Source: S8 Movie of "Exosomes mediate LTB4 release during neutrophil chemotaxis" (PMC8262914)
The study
The authors ask how neutrophils secrete the lipid attractant LTB4 while migrating towards a primary chemoattractant, the peptide fMLP, and whether extracellular vesicles are involved. They use human neutrophils and PLB-985 cells, a human blood cell line differentiated into neutrophil-like cells.

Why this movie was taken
It compares control cells with cells in which shRNA lowers Rab27a or SMPD2 (encoding nSmase1), two genes that earlier work linked to exosome secretion. Cells are in an EZ-Taxiscan chamber, a microfluidic migration device, with a low (subsaturating) fMLP dose, 1 nM. Images are greyscale transmitted light with no fluorescent marker. Six labelled panels: top row PLB-985 (parental), Rab27a Sh1, Rab27a Sh3; bottom row NS shRNA (non-specific control), SMPD2 Sh2, SMPD2 Sh4. In the first frame cells lie mostly along the top edge of each panel; the fMLP side is not labelled. One image every 15 s; the caption says 30 min, but the file has 102 frames (about 25 min at that interval). No clock or scale bar is visible.

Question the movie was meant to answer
How do the speed and directionality of migration towards low fMLP compare between the control and knockdown lines?

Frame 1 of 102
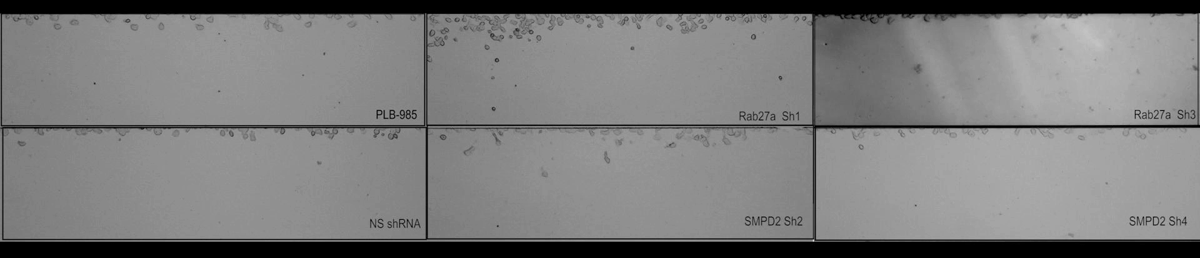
These neutrophil-like PLB-985 cells are poised at the start of a chemotaxis assay, with most still lined up along one edge of the chamber and almost none yet in the open channel. Neutrophils sense fMLP through the Gi-coupled receptor FPR1, which drives actin-rich protrusion at the front while myosin II contracts the rear. From other work, fMLP-stimulated cells also make LTB4, which acts through BLT1 on the same cell and its neighbours to amplify and relay the signal. That help should matter most at a subsaturating dose such as 1 nM.

The knockdowns probe how LTB4 gets out. nSmase1 generates ceramide, which can promote vesicle budding into multivesicular bodies, and Rab27a helps those bodies dock at the plasma membrane. If exosomes carry the relay, losing either protein could weaken migration; neither vesicles nor LTB4 are visible here.

Many cells are rounded, as expected before strong polarization, though a few SMPD2 Sh2 cells are already irregular or elongated and lie ahead of the edge. Rab27a Sh1 starts with a much denser, several-cell-deep crowd, which could itself alter relay or crowding. Since the fMLP side is unlabelled, the open channel is only presumably the up-gradient direction. Speed and directionality cannot be judged yet.

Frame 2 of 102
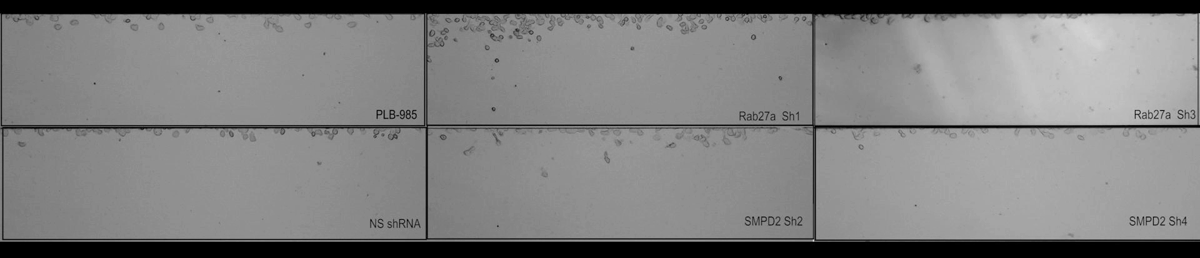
The cells have barely moved over these 15 s. All six lines still hold their starting positions, with no clear advance into the open channel. In SMPD2 Sh4, most cells at the edge keep their outlines, and a rounded cell just ahead of them stays in place. A few of its neighbours at the edge change outline slightly, which could be early membrane ruffling but is too small to call polarization.

This stillness says little about the knockdowns. In other work, neutrophil-like cells crawl at roughly 5–15 µm per minute, so even a migrating cell would cover only about 1–4 µm, less than its own diameter, in one interval. Cells may already be sensing fMLP, since receptor signalling and actin assembly begin within seconds, but neither is visible here. The shift in background shading in Rab27a Sh3 is uneven illumination, not a cell response.

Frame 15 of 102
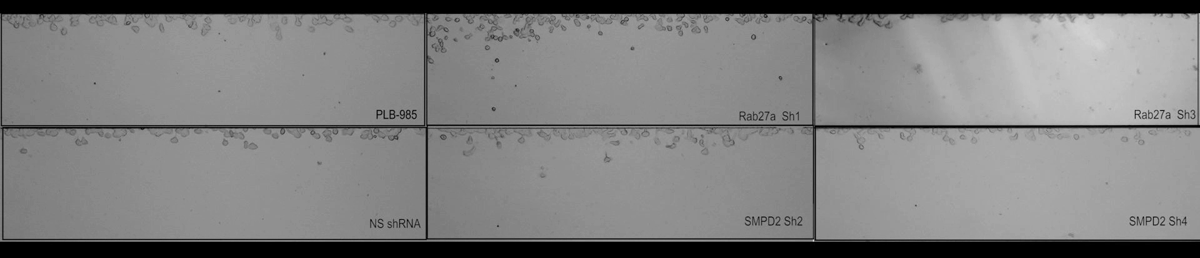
Cells in several lines have started crawling, turning the stillness of the first frames into a slow advance from the edge over about 3 min. More parental and NS shRNA cells have emerged into the channel, and the SMPD2 Sh2 edge is more crowded. In SMPD2 Sh4, a group of cells creeps forward by roughly one cell diameter, while one neighbour stays narrow and stretched before bending and broadening, and another spreads out. This is probably actin-driven protrusion at the front coupled to myosin II contraction behind, as weak FPR1 input begins to polarize the cells.

Reduced SMPD2 therefore does not abolish motility. The two SMPD2 Sh2 cells already out ahead change shape but gain little ground, so shape change alone is not productive migration. Rab27a Sh1 cells remain mostly in their crowd and Rab27a Sh3 cells stay near the edge, though crowding and poor contrast limit that reading. The paths are still too short to compare speed or directionality, or to show any loss of LTB4 relay.

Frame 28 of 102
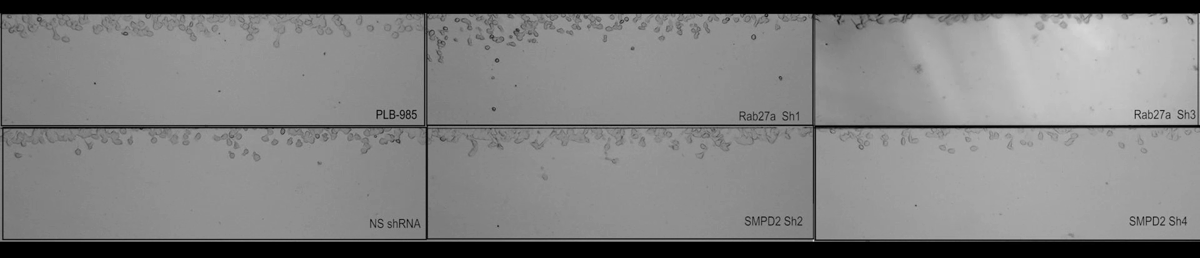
Migration is now sustained but slow. More parental and NS shRNA cells leave the edge and form a loose leading row. SMPD2 Sh4 cells also keep coming: over about 3 min, several leaders gain roughly one cell diameter, steadily rather than in a burst. One of them stretches with a broad end toward the channel and a narrow end trailing, which fits an actin-rich front and a contracting rear. SMPD2-depleted cells can therefore still polarize and hold a forward course, presumably on direct FPR1 input.

The Sh4 cell I described as spreading was probably two overlapping cells, since it resolves into two neighbours that separate as they advance.

The foremost SMPD2 Sh2 cells still change shape with little gain. Rab27a Sh1 cells rearrange and spread modestly from their crowd. The dark, compact bodies far ahead of them neither move nor reshape, so they are probably dead cells or debris and say nothing about how well this line responds. Rab27a Sh3 cells remain close to the edge. Any relay defect could take longer to appear; these short advances, with unequal starting crowds, do not yet rank the lines.

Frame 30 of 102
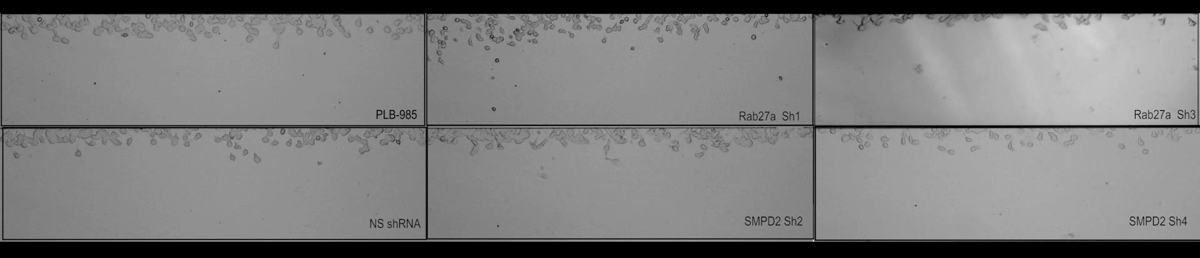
Over these 30 s, individual cells keep remodelling their shape while gaining very little ground, so polarity is changing faster than position. In SMPD2 Sh4, one leader goes from a smooth oval to a cell with a rounded body and a narrow extension pointing back and sideways. A neighbour nearer the edge becomes more angular and shows a thin strand running back toward the start line. Both shapes fit a forming or retracting rear, where myosin II contracts and lingering adhesions stretch the membrane into a tail, though transmitted light cannot show either directly.

The paired Sh4 leaders edge forward by only a fraction of a cell diameter, consistent with slow crawling. SMPD2-depleted cells can thus still reorganize front and back, but this says nothing about whether their LTB4 relay is intact.

The other lines broadly hold their positions, and the foremost SMPD2 Sh2 cell makes no clear gain. The interval is too short to separate knockdown from control.

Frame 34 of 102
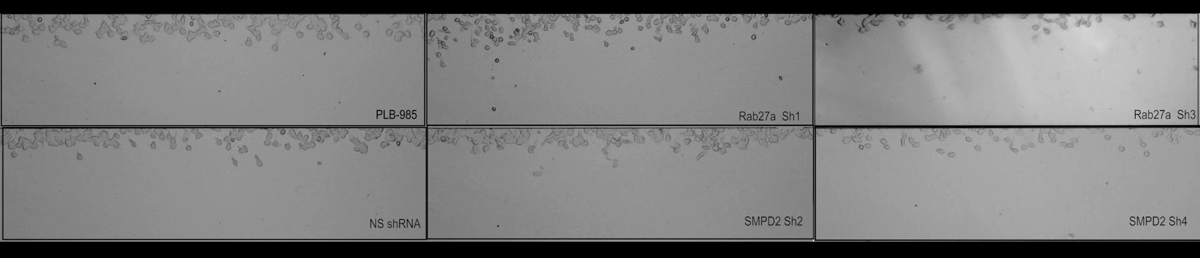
Over this minute, the migrating cells complete parts of a crawling cycle, with fronts creeping ahead and rears catching up. The parental cells now advance as a row, with several leaders gaining a quarter to half a cell length in step. In SMPD2 Sh4, the cell tethered to the edge keeps its thin strand for most of the interval, then largely loses it and rounds up without advancing. Release of a lingering rear adhesion, with myosin II contraction, probably explains that. The leader with the sideways extension draws it in and becomes compact, again with almost no gain, so that extension did not set a lasting direction. Its bent neighbour keeps a trailing tail while its body moves on, and the paired leaders gain about a third of a cell length.

NS shRNA leaders advance similarly, one as a pear shape with its narrow end toward the edge, so control and SMPD2 Sh4 cells share this slow, polarized gait. The foremost SMPD2 Sh2 cell shifts mostly sideways, consistent with poor orientation but only one cell. Neither Rab27a line shows a clear collective advance. Relay differences remain unresolved.

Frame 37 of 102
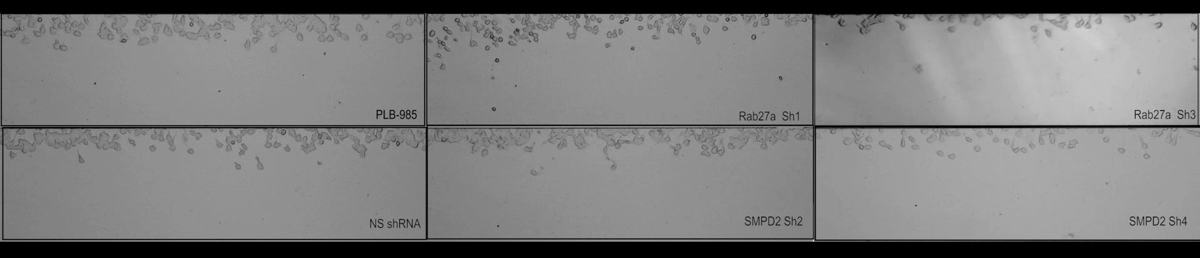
The leading cells keep crawling over these 45 s, and the clearest limit on some of them is now release of the rear. In SMPD2 Sh4, the bent cell draws its tail out into a longer, thinner strand while its body barely advances. A lingering rear adhesion is probably resisting the pull from the front. Its neighbour moves forward by a fraction of a cell length, and the paired leaders gain even less, so progress varies from cell to cell within one line.

The two foremost NS shRNA cells advance about half a cell length or more and keep rounded fronts with narrow, trailing rears, as expected when protrusion and retraction stay coupled. The typical tracked cell in both controls gains about a fifth of a length, so the lead is not confined to these two. One SMPD2 Sh2 cell also edges ahead on a long tail, while the foremost one rounds up without net gain. The Rab27a lines differ: some Sh3 cells near the edge creep forward, whereas the typical Sh1 cell gains nothing. Better forward progress in controls is emerging, but so short an interval cannot show whether LTB4 relay is responsible.

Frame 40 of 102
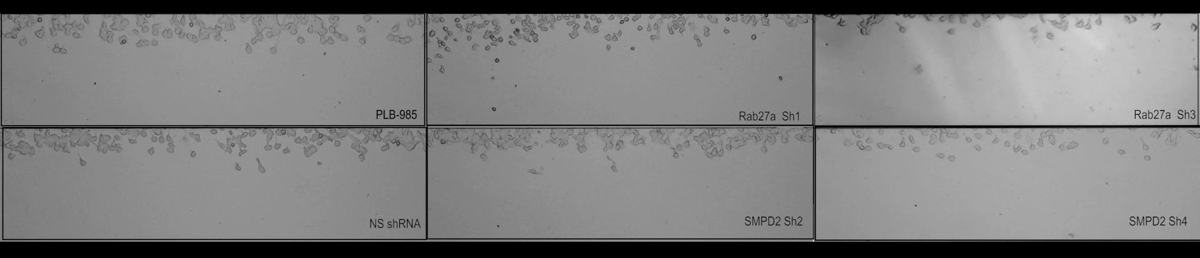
Protrusion and rear retraction remain loosely matched, so these cells gain only fractions of a length over 45 s. In SMPD2 Sh4, the bent cell is still held by its long tail and makes almost no headway, supporting the idea that slow rear release limits it. Its untethered neighbour and the paired leaders gain about a third of a cell length or less. Another compact leader becomes angular without advancing, so a tail is not the only brake; weak or unstable front protrusion is another possibility.

The foremost tailed NS shRNA cell moves a little farther on a drawn-out rear, but the rounded control cell beside it nearly stalls. That weakens the persistence advantage I suggested for the NS leaders. The foremost SMPD2 Sh2 cell stretches sideways without forward gain, suggesting that its polarity axis is still unsettled.

The parental row keeps inching forward as a group, by about a seventh of a length for the typical cell, and NS shRNA, Sh4 and the few emerged Rab27a Sh3 cells do much the same. Only Rab27a Sh1 shows no typical gain. Variation between neighbours is large, but it sits on top of a shared slow drift into the channel.

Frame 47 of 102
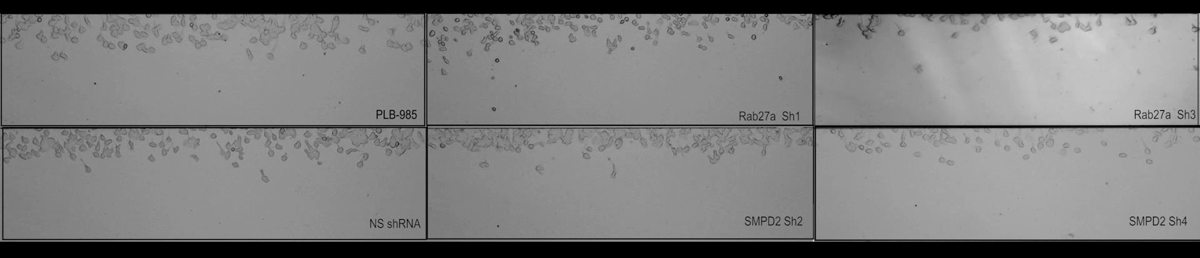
Crawling continues unevenly over these 105 s, with rear-attached cells again among the slowest. In SMPD2 Sh4, the bent cell draws itself into a compact oval with a thin strand still behind it, but gains essentially nothing. Another cell nearer the edge develops a clearer tail around mid-interval and holds its place, probably because the rear stays adherent while the front pulls weakly. Two compact neighbours and the paired leaders, none of them visibly tethered, each gain a third to half a cell length.

The foremost tailed NS shRNA cell makes the clearest progress, roughly a cell length, so a trailing tail does not necessarily stop migration when the body keeps pulling forward; its rounded neighbour gains little. The foremost SMPD2 Sh2 cell loses its sideways elongation and rounds up without forward gain, while the tailed cell beside it edges ahead.

Some Rab27a Sh3 cells creep from the edge, one obliquely, showing that this line can crawl. The lines now begin to part as groups: typical parental and NS shRNA cells gain about half a length, against a tenth to a fifth in Sh2 and Sh3 and almost none in Rab27a Sh1. That fits faster net progress in controls, without showing why.

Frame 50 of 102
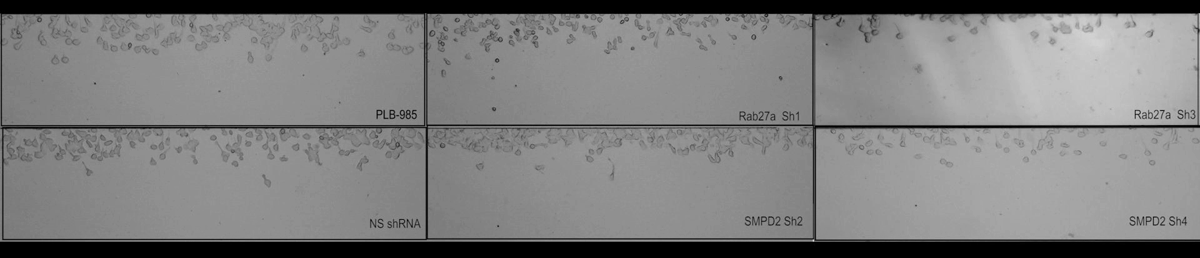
Slow crawling continues over these 45 s, and the clearest new point is that Rab27a depletion does not block it. Several Rab27a Sh3 cells creep ahead of the edge, one moving obliquely by about half a cell length while debris in the same panel stays put. I called Sh3 largely stationary earlier; a few of its cells are now clearly motile, probably on direct FPR1 input.

The foremost NS shRNA cell gains up to half a length as its rear shortens, consistent with myosin II contraction following the front. The two leading parental cells move similarly, as does the tailed SMPD2 Sh2 cell, though less far; the other foremost Sh2 cell flattens sideways without gain.

In SMPD2 Sh4, the bent cell stays held by its strand, but two other tailed cells advance about a third of a length, so a tail slows only some cells. Most of the Rab27a Sh1 crowd stays put, although a few cells at its margin gain a third to half a length. Gains overlap between the fastest control and knockdown cells, leaving any relay defect unresolved.

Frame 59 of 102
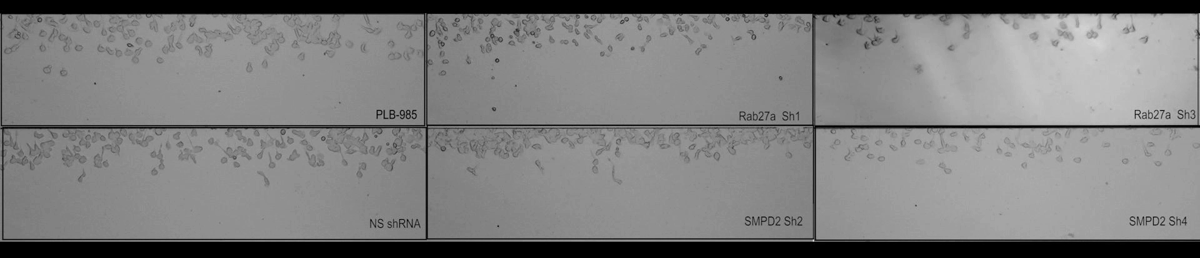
Cells in both control and knockdown lines keep crawling over these 135 s, and front advance and rear release remain out of step. A Rab27a Sh3 cell moves steadily forward by about a cell length, while its neighbour creeps ahead on a lengthening tail and curls. A nearby Sh3 clump also loosens into distinguishable, advancing cells. Rab27a depletion therefore permits sustained movement, not just brief steps, probably on direct FPR1 input.

The leading parental cells gain a cell length or more. The foremost NS shRNA cell narrows and stretches with little net gain, though others behind it gain about a length. In SMPD2 Sh4, the compact pair gains over half a length. The bent cell draws in its strand while its body inches forward by about a third of a length, as expected once rear adhesions let go; a neighbour meanwhile advances on a lengthening one. The foremost Sh2 cell elongates again on a long, curved tail.

Leaders overlap, but typical cells do not: parental, NS shRNA and Sh4 cells gain roughly half a length, Sh3 and Sh2 cells about a fifth, and Rab27a Sh1 cells almost nothing. Reduced relay could produce this, as could crowding or poor cell condition.

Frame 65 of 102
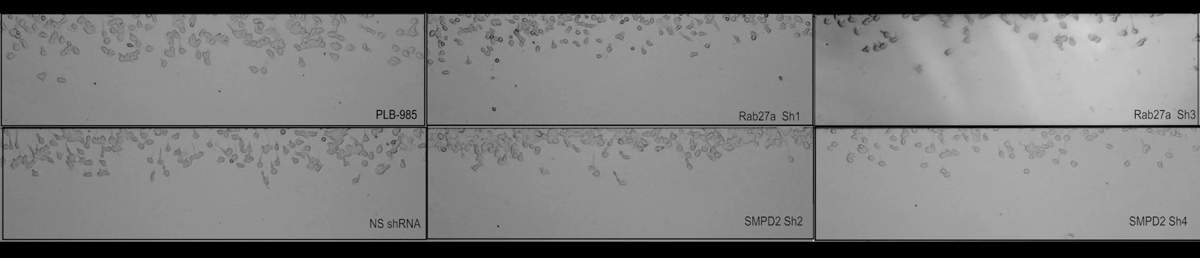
Crawling stays slow and uneven, and one cell suggests that rear attachment is not the only brake. In SMPD2 Sh4, the formerly tethered cell has already drawn in its strand, probably because its lingering rear adhesion gave way. Yet it gains almost nothing over these 90 s, passing from an oval to a pinched, two-lobed shape instead. Slow rear release alone, which I earlier thought limited this cell, is therefore an incomplete explanation; weak or unstable front protrusion probably contributes. A nearby cell moves ahead by a third to half a length despite the strand behind it.

The leading Rab27a Sh3 cell and its close neighbour each creep steadily forward by about half a cell length, while another stays put. The foremost parental cells gain a slightly greater distance. The foremost NS shRNA cell gains little, though others in its line advance half a length or more. One leading SMPD2 Sh2 cell draws into a rounded front with a tail pointing back, gaining modestly. The typical Rab27a Sh1 cell gains nothing. Leaders still overlap between lines, so relay loss remains unproven.

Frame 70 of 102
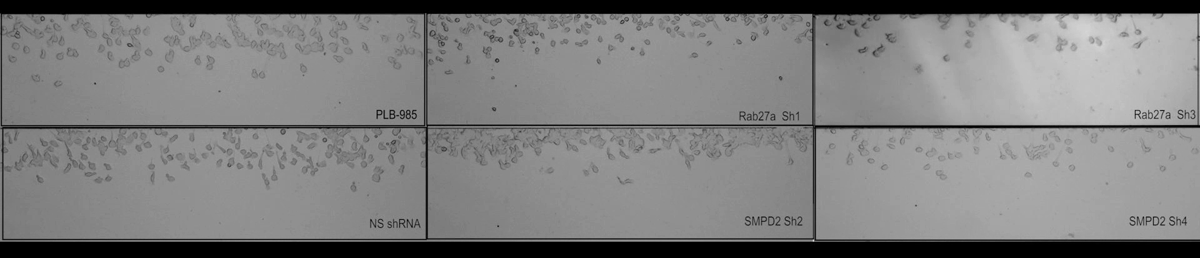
Crawling remains slow and polarized over these 75 s, and Rab27a-depleted cells can still hold a straight course. The leading Rab27a Sh3 cell advances in small, regular steps by roughly two-thirds of its length, while its rear neighbour gains about half a length and another cell stays put. Sh3 cells can therefore sustain an orientation for minutes, presumably on direct FPR1 input, though nothing here shows whether they release LTB4.

One NS shRNA leader gains most of a cell length and draws ahead of the previously foremost tailed cell, which barely moves. The foremost parental cells advance over half a length. The foremost SMPD2 Sh2 cell loses its rounded-front, tail-behind shape and bends sideways with almost no gain, so its forward polarity was brief.

In SMPD2 Sh4, leaders inch forward while a cluster nearer the edge stays put, bristling with thin strands, probably retraction fibres left by lingering adhesions. The Rab27a Sh1 crowd changes little, but its foremost cell gains over half a length, so even this line contains cells that can steer forward. The difference between lines lies in how many cells do so, more than in how well the best ones move.

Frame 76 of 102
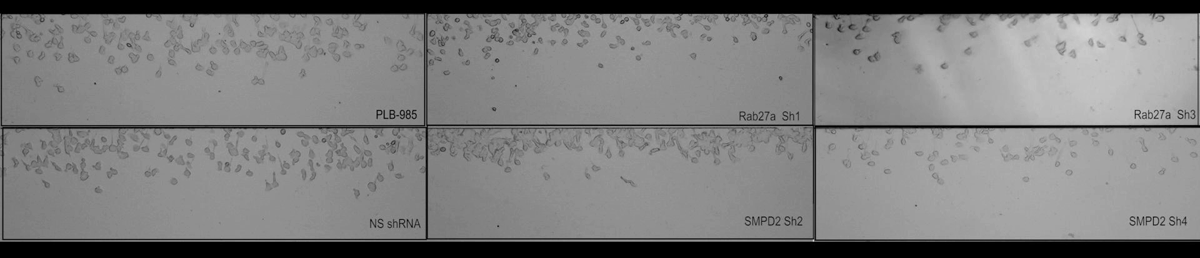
Rab27a-depleted cells keep up directed crawling over these 90 s. The leading Rab27a Sh3 cell advances in nearly every interval, gaining about a cell length with little sideways drift, and its rear neighbour follows at almost the same pace. A third cell, initially stretched, gathers its body into a rounded front with a tail behind and moves obliquely forward, as expected when front protrusion and myosin II contraction separate along one axis. Another Sh3 cell stays put, so responsiveness still varies within the line. The foremost Rab27a Sh1 cell also gains about half a length, ahead of a crowd that hardly moves.

In SMPD2 Sh4, one cell near the edge becomes pear-shaped, with its broad end toward the channel, and gains about half a length; compact neighbours gain less and the bristling cluster barely moves. The foremost SMPD2 Sh2 cell remains sideways without clear gain. NS shRNA leaders advance by half a length to a full length, and the parental leaders by about half a length or more.

Steady Sh3 leaders probably reflect direct FPR1 guidance. They do not rule out a relay defect, which might instead reduce how many cells respond.

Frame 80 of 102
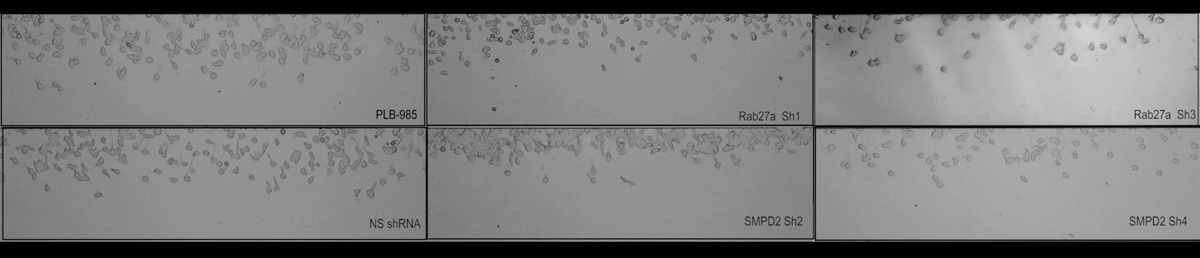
Rab27a-depleted cells keep their forward course over this minute. The leading Rab27a Sh3 cell advances in small, even steps, gaining about 0.4 of its length with almost no sideways drift. The cell behind it gains about half a length, slightly narrowing the gap. Such steady creeping suggests that front protrusion and rear retraction run nearly continuously, probably under direct FPR1 guidance. A third Sh3 cell changes from an oblique, stretched outline to a lobed one with little gain, so movement still varies within the line.

In SMPD2 Sh4, advances are small. Two adjacent parental leaders draw apart as each inches forward. One rounded NS shRNA leader gains about half a length, as do several cells behind it, while its tailed neighbour stalls. Two tailed SMPD2 Sh2 cells advance modestly, whereas the sideways one does not. The Rab27a Sh1 crowd barely changes, although its foremost cell creeps on by a fraction of a length. Leader speeds still overlap, but most Sh1 and Sh2 cells have stayed behind near the edge while the controls have spread into the channel, a pattern that weaker relay could produce.

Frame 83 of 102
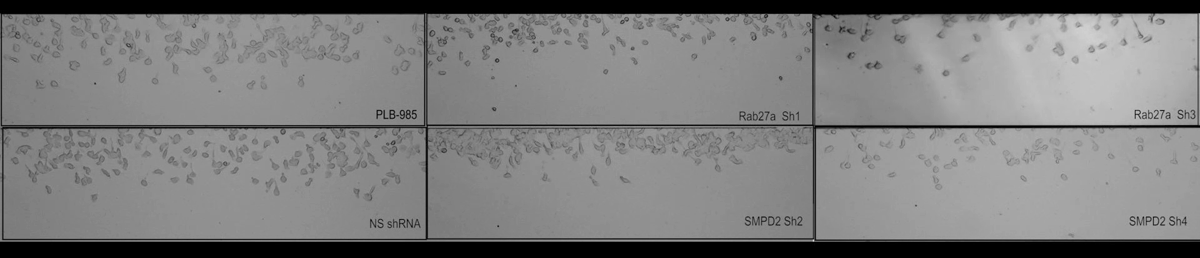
Rab27a-depleted cells keep crawling with their front and rear well coordinated. Over these 45 s the leading Rab27a Sh3 cell gains about half its length in three nearly equal steps. The cell behind advances slightly less and stretches into an oblique shape with a faint trailing rear, as expected when protrusion briefly outruns retraction.

In SMPD2 Sh4, remodelling near the edge exceeds travel. A rounded cell elongates on a tail without much net gain, while two others draw out of their clusters and become distinct. Front protrusion is probably working against cell–cell contacts or lingering rear adhesions, so these cells remain mechanically active even when slow.

The sideways SMPD2 Sh2 cell shortens and becomes compact without advancing, probably by retracting its old axis before repolarizing. A tailed Sh2 cell beside it meanwhile gains about a third of a length. The foremost parental and NS shRNA cells inch forward or stall, but several NS cells just behind gain about half a length, matching the Sh3 leader, and so does the foremost Rab27a Sh1 cell. Persistent crawling is thus available to control and Rab27a-depleted cells alike, which does not exclude a population-level relay defect.

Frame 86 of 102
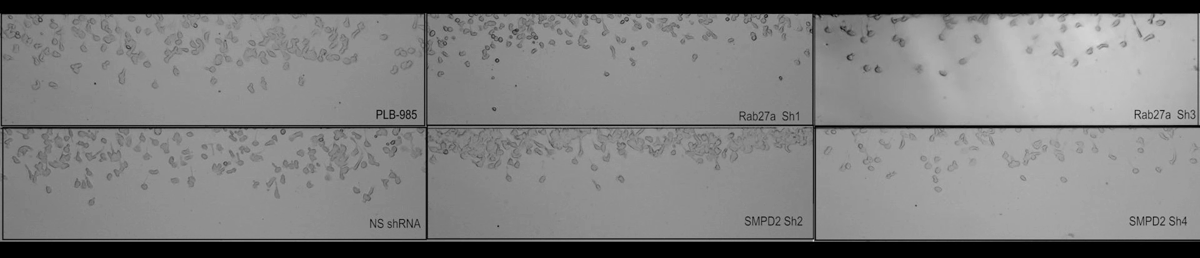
The foremost Rab27a Sh3 cell stalls over these 45 s and appears to lose its forward axis. It gains a little at first and briefly trails a thin strand, then flattens into a crescent lying across its earlier path and slips slightly sideways. Its leading edge has probably weakened or split, so actin pushes laterally while the front-to-rear axis is reset.

The cell behind it keeps crawling obliquely by about half a length, with a faint tail along its line of travel. Loss of polarity in the leader is therefore not a failure of the whole line. Weak or noisy FPR1 input at 1 nM could explain such lapses, as could reduced LTB4 reinforcement, and the movie cannot separate these.

One NS shRNA leader and the lowest SMPD2 Sh4 cell each gain up to about half a length. Two SMPD2 Sh2 cells behave oppositely: the formerly sideways one drifts laterally, while a tailed one drives forward by about half a length and passes it to become the foremost in its line. The few Sh2 cells that leave their band can thus polarize and persist, so the line's poor advance is not a general loss of motility.

